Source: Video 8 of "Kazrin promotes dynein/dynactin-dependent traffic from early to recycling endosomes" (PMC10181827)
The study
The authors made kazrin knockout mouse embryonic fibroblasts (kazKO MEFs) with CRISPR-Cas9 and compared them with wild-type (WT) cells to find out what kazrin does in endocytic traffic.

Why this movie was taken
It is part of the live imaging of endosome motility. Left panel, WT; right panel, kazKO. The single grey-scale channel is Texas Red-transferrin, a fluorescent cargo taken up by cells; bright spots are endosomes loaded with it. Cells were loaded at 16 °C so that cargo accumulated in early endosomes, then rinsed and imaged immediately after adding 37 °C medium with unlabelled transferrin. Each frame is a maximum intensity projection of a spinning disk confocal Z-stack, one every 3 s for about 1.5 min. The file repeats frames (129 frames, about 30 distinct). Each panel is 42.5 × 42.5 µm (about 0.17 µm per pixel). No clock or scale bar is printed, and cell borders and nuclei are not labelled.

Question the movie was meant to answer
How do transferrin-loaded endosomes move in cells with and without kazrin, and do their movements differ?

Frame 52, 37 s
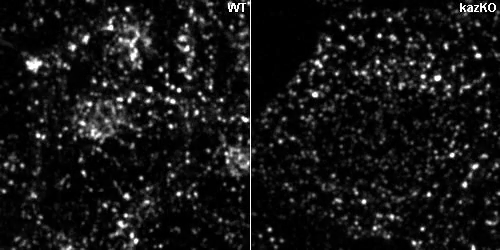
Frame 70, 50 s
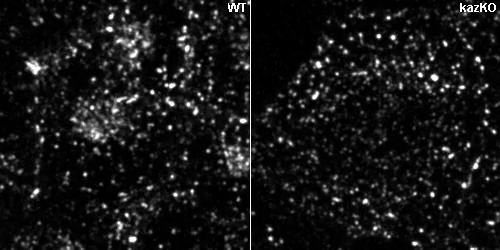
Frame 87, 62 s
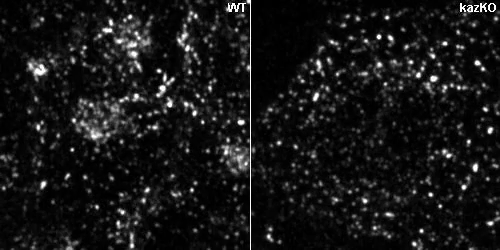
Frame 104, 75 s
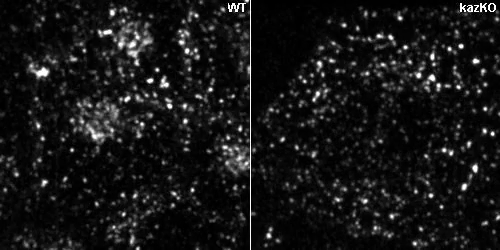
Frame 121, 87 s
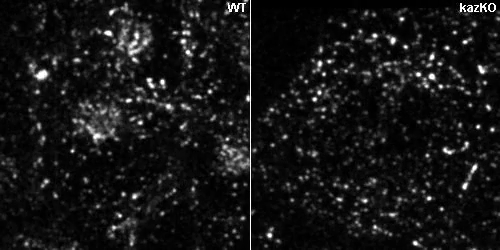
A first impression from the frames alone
A recurring bridge between two nearly fixed kazKO endosomes forms, breaks, shortens, re-forms and ends as a beaded rod. Seen: the two end bodies barely move while a linear element between them appears near 28 s, parts from one end at 43-46 s, shrinks by 62 s, spans the gap again from about 65 s and persists to the end, always on the same axis. Known: recycling tubules are normally pulled out by motors and severed. Inference: scission may be slow or incomplete without kazrin, so one tubule stays or regrows; alternatively, small carriers shuttle along one fixed microtubule between two docked endosomes. The repeated axis and the failure of the ends to approach argue against a contracting link. No WT pair followed here shows so long-lived a link, but this is one example.

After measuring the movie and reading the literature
A flickering strand between two stalled endosomes
In one pair of endosomes in one mouse cell lacking kazrin, a thin strand of labelled cargo appeared to grow from one body to another about 3.7 µm away, came loose, and joined the two again for the last 25 seconds; nothing measured here ties this to the loss of kazrin.

Two bright transferrin-filled endosomes in one kazKO cell sit about 3.7 µm apart and barely move for 90 s. The gap is dark at 9-15 s. From about 22 s a stub grows out of the upper endosome, and by 28-41 s a thin strand reaches the lower one. At 43 s it parts from the upper body and hangs as a curved hook from the lower. It shortens to roughly 1.2-1.7 µm but never vanishes, and from 65 s it spans the gap in every frame, finishing as a beaded rod. So the reported sequence is visible, with one correction: the strand persists through the supposed break.

This is one pair in one cell, chosen after viewing. Statistics alone do not set it apart. Bright pairs in this cell have filled gaps no more often than flanking lines (3 of 160 against 5 of 320), and the random-line rate of 0.3% would give about half a pair as long-filled by chance. The case for a real link rests on the order of events: stub, hook, and return on the same axis.

The strand enters from one side at about 0.15 µm/s and then mostly dwells. That favours one tubular carrier held between two bodies over repeated shuttling, though late in the film the brightest point lies back toward the upper end. Smoothing, Z-projection and the 3 s interval hide whether it is one membrane. The ends close from 4.07 to 3.31 µm, as unlinked pairs also do by chance, so their spacing says nothing about contraction.

Poor scission without kazrin is untested. The strand does part from its parent. Loose links and beaded chains appear in wild-type and kazKO windows. Long-linked isolated pairs number 4 of 901 in large panels lacking functional kazrin and 2 of 369 in those with it; most hits are rows of spots, so this count neither supports nor excludes an effect.

The paper shows the structure without describing it: Figure 6-figure supplement 1 colours the same rod blue as an endosome trajectory. In the movie, part of that mark is a standing strand. One mark says nothing about the published averages.

The nearest opened work shows endosomal tubules that cannot detach after kinesin-1 loss; reversible contacts and long tubules after spastin loss are also known. This is one more example of familiar endosome behaviour.

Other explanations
1. Small separate carriers pausing on one fixed microtubule between two docked endosomes (about 28%). For: beaded late appearance, constant axis, brightest point moving back toward the upper end late. Against: the kymograph shows one slow inward pass, then dwelling signal; at about 0.5 µm/s a 3.7 µm crossing would take 7 s, 2-3 frames, and repeated crossings are not seen. Faster or dimmer carriers are not excluded.

2. Superposition in the maximum projection of an unrelated elongated or passing endosome (about 20%). For: Z-projection; bright pairs show no more filled runs than flanking lines (3/160 against 5/320); about 0.5 such pair expected by chance from the random-line rate. Against: the strand grows from one end and meets both ends on one axis twice.

3. Delayed scission because kazrin is absent, the first reader's leading reading (about 5%, as an added cause on top of the best explanation). For: kazrin C binds EHD1/EHD3, LIC1-dynein/dynactin and kinesin-1 in the paper (and abstract). Against: 1 example; the strand does part from its parent at 43 s; linked pairs number 4/901 in large-field panels lacking functional kazrin and 2/369 in those with it (Fisher p=1.0). Few cells, non-independent pairs and poor hit quality mean low power.

4. Artefact of repeated frames, bleaching or registration (about 2%). 30 genuine frames, field drift under 0.1 µm, panel mean 16.9 to 18.8.

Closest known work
NEAREST OPENED: PMC7156633 (passages read): early endosomes of Kif5b-deficient or nocodazole-treated dendritic cells form tubulations that fail to detach, filmed by spinning disk. Same: live early endosomes, lasting tubules, motor involvement. Different: other gene and cell, tubules on one endosome, counted in many cells. What is left as new here is only one two-ended strand that parts and rejoins, in a kazKO fibroblast.

PMC9359993 (passages read): FERARI, which contains EHD1, mediates kiss-and-run of Rab5 and Rab11 vesicles with SNX1 sorting endosomes in worm and HeLa cells. Same: reversible contact. Different: markers, faster imaging, no kazrin.

PMC5179261 (passages read): spastin or IST1 depletion lengthens endosomal tubules. Different: automated counts of SNX1 tubules in images, no two-ended link. PMC3734076, the spastin study it cites, could not be opened.

PMC4637876 (abstract opening only): liposome-triggered tubules in NIH3T3 fibroblasts proceed, retreat, break and fuse. Same kind of dynamics, different trigger.

PMC10181827 is the source and the only kazrin endosome paper returned.

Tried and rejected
Filled-gap counting for all bright pairs: in WT and the GFP panels flanking lines fill often too, and in Video 8 kazKO pairs show no excess over them. Isolation and flank-contrast version: few true hits, mostly spot rows on inspection. Intensity transfer between ends: impossible, both clipped. Approach of the ends as evidence for contraction: inside the null from other pairs. Finding this field in Video 10: no window matches Video 8 kazKO on the first frame (best 0.33).

